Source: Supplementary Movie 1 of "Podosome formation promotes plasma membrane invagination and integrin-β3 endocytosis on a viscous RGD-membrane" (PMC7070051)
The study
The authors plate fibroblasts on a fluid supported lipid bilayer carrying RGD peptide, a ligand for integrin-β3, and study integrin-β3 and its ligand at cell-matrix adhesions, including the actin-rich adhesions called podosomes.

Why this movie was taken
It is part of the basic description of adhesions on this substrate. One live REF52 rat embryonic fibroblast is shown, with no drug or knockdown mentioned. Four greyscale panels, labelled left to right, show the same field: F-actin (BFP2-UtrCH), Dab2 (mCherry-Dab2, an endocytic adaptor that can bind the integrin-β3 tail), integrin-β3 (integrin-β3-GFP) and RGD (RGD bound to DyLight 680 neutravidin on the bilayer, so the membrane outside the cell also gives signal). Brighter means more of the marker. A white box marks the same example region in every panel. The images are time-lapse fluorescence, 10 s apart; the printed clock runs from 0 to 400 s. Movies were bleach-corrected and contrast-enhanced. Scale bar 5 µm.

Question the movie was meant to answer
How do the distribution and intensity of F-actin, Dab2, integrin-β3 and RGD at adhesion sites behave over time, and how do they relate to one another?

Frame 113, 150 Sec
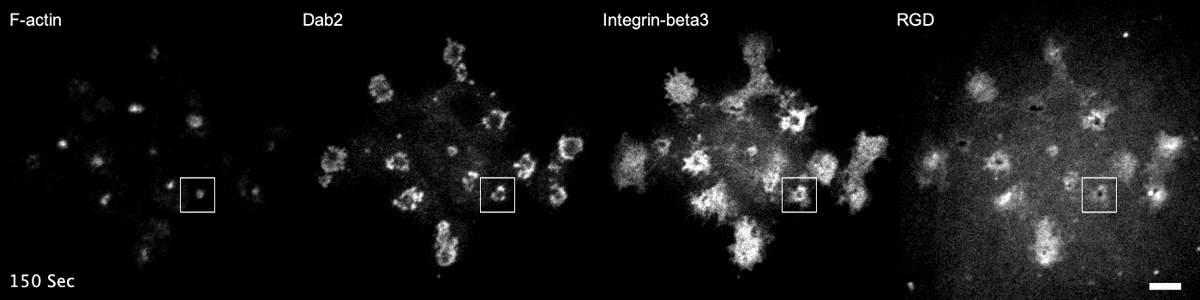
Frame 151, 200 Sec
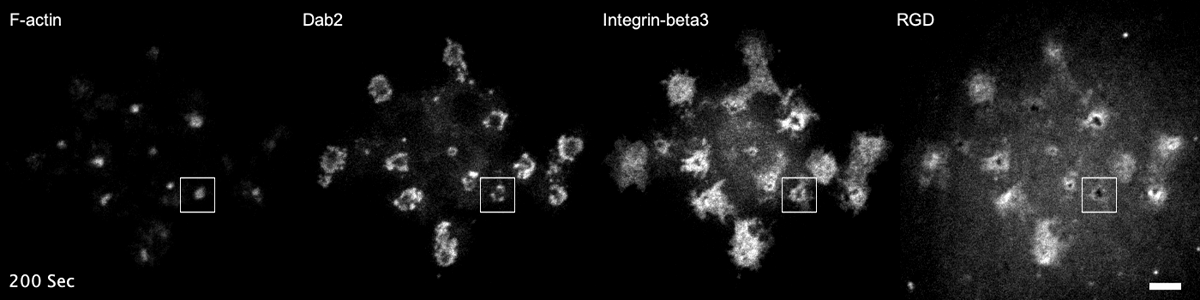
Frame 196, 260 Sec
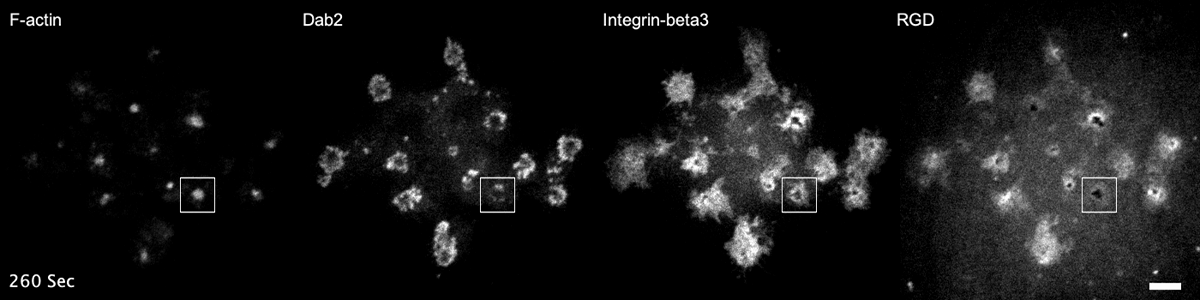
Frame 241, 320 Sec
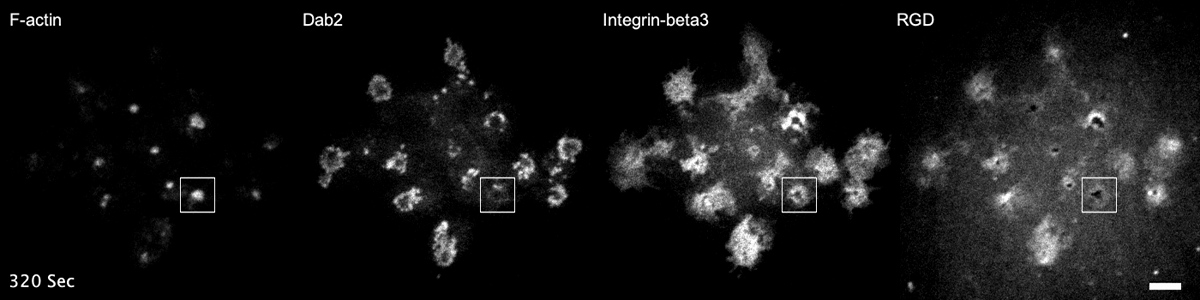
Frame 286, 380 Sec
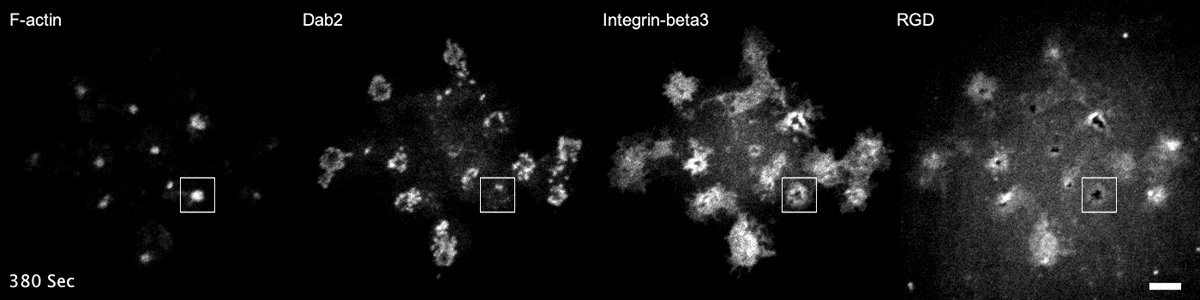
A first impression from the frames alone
Dab2 leaves an integrin-β3 adhesion as its actin core matures, while the integrin stays. Seen: Dab2 beads surround the young core at 150 s, weaken by 200 s and are reduced to one rim bead and a trace by about 250 s. F-actin keeps brightening over the same period. The tiny central cluster's Dab2 ring fragments after its core strengthens (about 280-320 s). Peripheral sites with weaker cores keep their Dab2 rings, and the star-shaped site keeps Dab2 for a long time despite strong actin. Established: Dab2 can bind the β3 tail and link it to clathrin. Inference: clusters may switch from an endocytic-adaptor state to an actin-linked state above a core-size threshold or after a delay, perhaps through competition for the β3 tail or loss of liganded integrin.

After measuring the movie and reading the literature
Endocytic adaptor leaves adhesion as actin core grows
At one adhesion in one cell the endocytic adaptor Dab2 leaves faster than its integrin while an actin core grows, as the source paper already states and plots for this same adhesion; only 4 of 12 adhesions measured in the cell lose Dab2 faster than integrin.

What could not be tested comes first: only this movie carries Dab2, there is one cell, actin is not perturbed and talin is not imaged. Cause and mechanism are therefore untested.

On a fluid RGD membrane, fibroblasts gather integrin-β3 into clusters that carry Dab2, an endocytic adaptor. The first reader saw Dab2 leave the boxed cluster as its actin core matured. The pixels agree. The core brightens about eightfold. Dab2 above background ends at 0.32 of its start, with one rim bead left, while integrin ends at 0.61; the contrast survives 12 choices of region and threshold. Integrin is thus partly retained, not unchanged. Bleaching and scaling are excluded: panel means are flat and 7 of the 11 other sites keep Dab2 at 0.81 or more in the same frames.

It is not a general rule in this cell. Dab2 falls further than integrin at 4 of 12 sites, clearly at 2 (box and central); at 8 of 12 integrin falls further. The star-shaped site loses both nearly equally.

The proposed core-size threshold or delay fails. Three sites pass the core level at which the box had lost 40% of its Dab2 yet keep 0.93 or more, one site with almost no core falls to 0.66, and time with a strong core predicts nothing. Core growth does better: Dab2 loss relative to integrin tracks it across 12 sites (rho -0.71), though Dab2 alone does so only weakly without the box (-0.49, p 0.125). At all three named sites Dab2 loss is half done before core growth is, and integrin loss earlier still. I also tested whether a hole in the RGD layer gates the loss. Its correlation is higher (0.83), but at the central site Dab2 falls 150 s before the hole, and without the named sites rho is 0.60, p 0.088. I withdraw that as a claim.

The event is in the source paper. Fig 1a uses this very box, and Fig 1b averages nine podosomes with Dab2, integrin and RGD falling; the Discussion says so for Dab2 and clathrin. Fig 4 shows clathrin loss with a weak-actin control, and Movie 3 agrees for its strong-actin zone, although its control drifts down too. The suggested competition is partly covered by Dab2/talin exclusion in Supplementary Fig 1 and by reversible exchange in PMC4846324. What is left is a correlational, after-the-fact refinement from one cell, so I score it low.

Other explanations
1. Talin or another tail binder displaces Dab2 (50% as contributor, compatible with the above). For: source Supp Fig 1e-f, Dab2/talin exclusive and talin rising as clathrin leaves; PMC4846324, reversible exchange. Untested here: no talin channel.
2. Fixed core-size threshold or delay (5%). For: 2 sites lose Dab2 selectively as cores grow. Against: Llow, s171, R256, L34; time above 110 gives rho 0.01. Growth, rather than size, still correlates.
3. Dab2 follows loss of liganded integrin (25% as contributor). For: integrin half-change precedes Dab2 at 3 of 3 sites; star and L34 lose both. Against: integrin vs Dab2 retention rho 0.56, p 0.059; integrin falls further than Dab2 at 8 of 12.
4. Opening of a hole in the RGD layer gates Dab2 loss (5%). For: hole darkness vs Dab2 rho 0.83, leave-one-out 0.77-0.90. Against: at central Dab2 falls before the hole (190 vs 340 s); without the three named sites rho 0.60, p 0.088.
5. Membrane displaced from the focal plane (15%). Against: in the 4-6 px ring Dab2 goes 93 to 36 but integrin only 139 to 115; the paper's IRM puts the core in closest contact.
6. Bleaching or scaling (under 3%). Against: 7 of 11 other sites keep Dab2 0.81-1.04 in the same frames.

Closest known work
PMC7070051 (source, opened): same event, cell and box, plus the nine-podosome average; differs only in having no site-by-site comparison that I found. PMC4846324 (opened in passages): same substrate and proteins; Dab2 joins beta3 clusters without force, excludes talin, and the exchange is reversible; it describes mainly Dab2 gain, not loss at a podosome. Left as new after both: only the unproven site-to-site variation in one cell. PMC6800454 (not opened): piconewton integrin forces in podosomes on fluid substrates. PMC5511353 and PMC9576739 (not opened): actin regulates clathrin plaques or flat lattices; different structures. PMC3898747 could not be opened.

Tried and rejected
Bleaching, scaling and repeated frames. ROI radius and threshold, 12 settings. Fixed core threshold and core duration: not supported. 'Integrin stays': about 40% of above-background signal is lost. Star as selective Dab2 loss: marginal only (0.55 vs 0.61). RGD-hole gating: favoured in my first draft, then weakened by event order and by leaving out the three named sites; partial rho for hole given core growth 0.60, core growth given hole -0.20, so hole and core growth (rho -0.67 with each other) are not cleanly separable. Plain disc means dilute the Dab2 drop. A first script failed.

